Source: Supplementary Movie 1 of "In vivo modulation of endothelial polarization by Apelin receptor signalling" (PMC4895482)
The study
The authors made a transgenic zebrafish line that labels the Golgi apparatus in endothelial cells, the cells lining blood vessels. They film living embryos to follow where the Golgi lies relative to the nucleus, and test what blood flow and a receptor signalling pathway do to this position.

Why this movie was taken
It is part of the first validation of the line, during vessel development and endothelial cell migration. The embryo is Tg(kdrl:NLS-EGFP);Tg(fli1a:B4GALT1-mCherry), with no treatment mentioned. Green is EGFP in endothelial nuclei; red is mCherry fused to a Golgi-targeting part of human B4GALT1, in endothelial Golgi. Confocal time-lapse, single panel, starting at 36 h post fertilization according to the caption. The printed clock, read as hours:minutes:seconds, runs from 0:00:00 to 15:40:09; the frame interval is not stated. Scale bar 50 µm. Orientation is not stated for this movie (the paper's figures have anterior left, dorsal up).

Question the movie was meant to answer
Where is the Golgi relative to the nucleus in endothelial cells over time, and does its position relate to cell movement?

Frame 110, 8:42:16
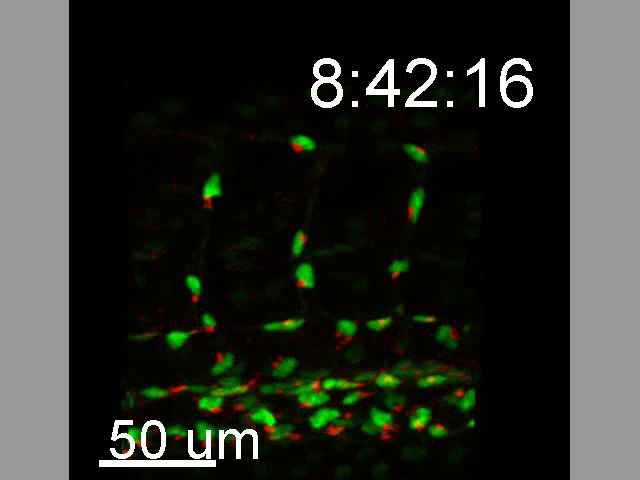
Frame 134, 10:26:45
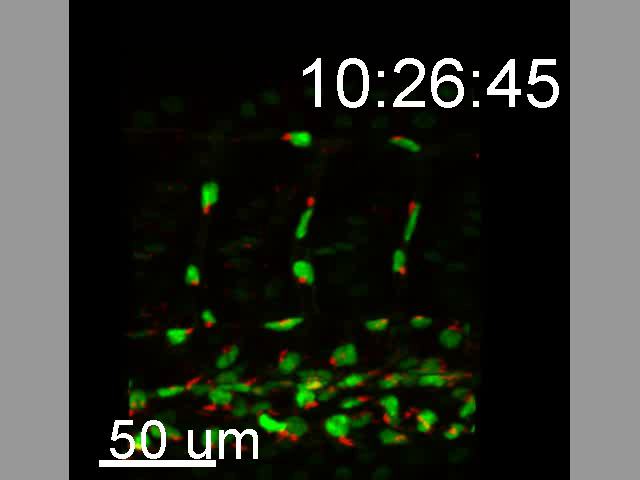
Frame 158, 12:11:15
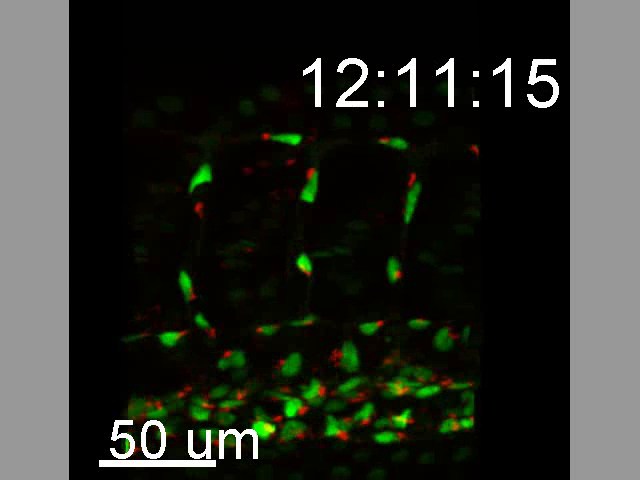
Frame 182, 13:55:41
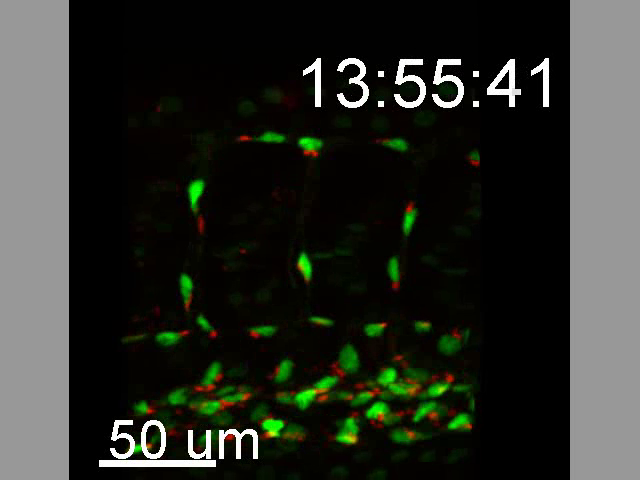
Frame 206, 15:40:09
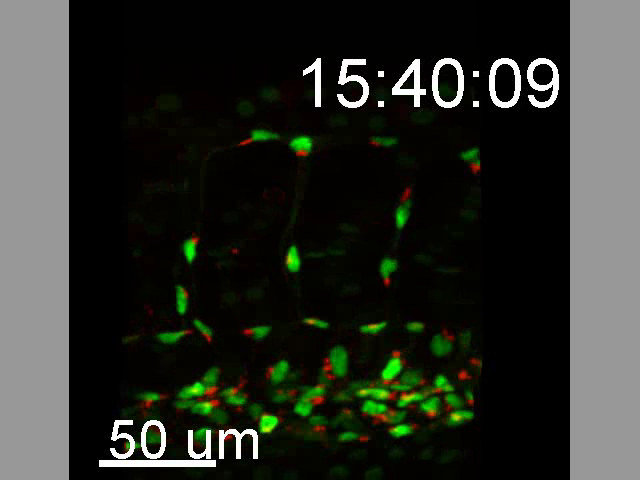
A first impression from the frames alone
Nuclei move around the loop in one direction: up the second stalk, along the dorsal vessel, down the leftmost stalk. Seen: two cells of the second sprout reach the dorsal level one after the other (by 8:42:16 and by 13:03:28 to 13:55:41). The first arrival then moves along the dorsal vessel toward the leftmost stalk with its Golgi ahead. The leftmost top nucleus meanwhile drops far down its own stalk. The three steps follow in order late in the movie: arrival, dorsal advance, leftmost drop. Known: endothelial cells can polarise and migrate against flow. Inference: if the leftmost stalk is arterial and the second is venous, all three legs run against flow, so the loop would pass cells from the venous to the arterial side. Alternatively, a tension or crowding train could link them without flow. Against a simple version: the lowest cell of the second sprout stays put, the dorsal cell slips back at the end, and only one loop is seen.

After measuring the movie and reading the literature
Vessel nuclei shift around one loop, cause unshown
In one zebrafish embryo, nuclei of vessel-lining cells move up one trunk vessel, forward along the top vessel and down the next, but none is seen to pass from the top vessel into the descending one, and a later study of many such vessels already describes cells leaving veins for the top vessel and entering arteries from it.

What would decide this claim is missing: the movie has no flow, lumen or membrane marker, and shows one candidate loop. In that loop, no dorsal nucleus (0 of 1) is seen entering the leftmost stalk. A vein-to-artery passage is therefore untested.

The movements themselves are real. The file holds 19 distinct images, 52 minutes apart, and the field drifts, so I tracked nuclei against background tissue and repeated the correction with four regions. Two of three nuclei in the second stalk climb to the dorsal level. The first then advances left 37 to 45 pixels, Golgi in front, and slips back 16 to 22. The leftmost upper nucleus drops about 50 pixels in one interval under every correction, after its Golgi had sat below it in four of four images.

Several measurements weaken a one-way train. The leftmost nucleus had already descended 45 to 55 pixels by 6.1 h, before any cell from the second stalk reached the dorsal level at 7.8 h, and partly rose again. The dorsal advance began before the second arrival. Of three dorsal nuclei, one clearly advanced, one moved 7 to 22 pixels depending on the correction, and one stayed. Other measurements speak for coupling: the largest dorsal and leftmost steps share one interval, and step correlations two images apart are positive (r 0.73 and 0.83), but rest on seven points and do not survive correction for twelve tests.

The leftmost stalk looks arterial by its ventral Golgi; this is inference. A venous second stalk is doubtful: no secondary sprout was visible joining it, and its late Golgi positions are ventral or lateral, whereas the paper's scheme puts them dorsally in veins. That scheme does draw dorsal-vessel flow to the posterior with Golgi anterior, so the dorsal leg probably opposes flow. The other three movies do not show the dorsal vessel.

Supplementary Figure 1 shows this movie and marks polarised cells of the second and third stalks, but crops out the leftmost one. Figures 1-3 and Supplementary Figures 3 and 4 do not discuss a loop. The nearest opened paper, PMC8918813, already reports venous stalks losing cells to the dorsal vessel and arterial stalks gaining cells from it. PMC6294260 reports upstream migration in venous stalks but none in arterial ones, and PMC6737902 slight ventral movement in arterial ones.

Known local behaviours lining up in one loop is the likeliest reading, at about 60%. Coupling between cells is all that would be new, and one loop cannot show it.

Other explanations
1. Flow-opposed vein-to-artery transfer around this loop, about 23%. For: direction fits the route known from many vessels. Against: 0 of 1 dorsal nuclei enters stalk 1; no secondary sprout into stalk 2 was visible, though a dim one could be missed; from 13 h the second arrival has its Golgi below it and the lowest cell's is lateral or ventral, unlike the venous scheme. Flow untested.
2. Tension or crowding train, about 12%. For: same-interval largest steps and lag-2 correlations. Against: not significant over 12 tests, no lag-1 effect, stalk 1's first descent predates arrivals, the lowest stalk 2 cell hardly moves, and the dorsal cell slips back while stalk 1 stays down. Ablation needed.
3. Drift, projection, identity swap or nuclei sliding within long cells, about 5% for the whole pattern. Leg 3 is robust to drift; leg 2's net advance is not large (15 to 28 px). Stalk 1 holds two nuclei before and after the drop, but identity across a 51 px jump is inferred; no membrane marker shows cell bodies.

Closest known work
PMC8918813 (WASp, Development 2022; opened): nearest. Nuclei tracked to 44 hpf: 76% of venous stalks gave one or two cells to the dorsal vessel, 60% of arterial stalks received one or two from it, never the reverse in controls; arterial velocity turns ventral (-0.6 um/h). Same: the direction of exchange at both ends. Different: A/V identity assigned and cells seen crossing; movement near zero by 40 hpf, whereas here it runs to about 51 hpf by caption staging. Left as new: only possible step coupling between cells in one loop, unproven.
PMC6294260 (Weijts 2018; opened): upstream migration in venous stalks pushes arterial cells into the dorsal vessel. It found no migration in arterial stalks, which speaks against a simple arterial leg here.
PMC6737902 (Geudens 2019; opened): same Golgi line; ventral polarity in arterial, dorsal in venous stalks, already before connection; slight ventral versus dorsal nuclear movement. No loop tracking.
PMC4275597: not opened, abstract only; vein-derived tip cells form arteries in fin and retina.

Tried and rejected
Treating every frame as a time point: only 19 distinct images. Raw positions: rejected for drift; four registration regions compared, with an imposed-shift control. My first draft counted anterior dorsal movement as 2 of 2; corrected to 1 clear, 1 marginal, 1 stationary of 3. Venous sprout into stalk 2: none convincing; stalk 3 has a faint line below the aorta, not enough to assign it. Replication in three other movies: dorsal vessel not in view. Automatic Golgi centroids pick up neighbours in some images, so directions were checked by eye. Step correlations: suggestive at lag 2 only, 7 points, not significant after correction.

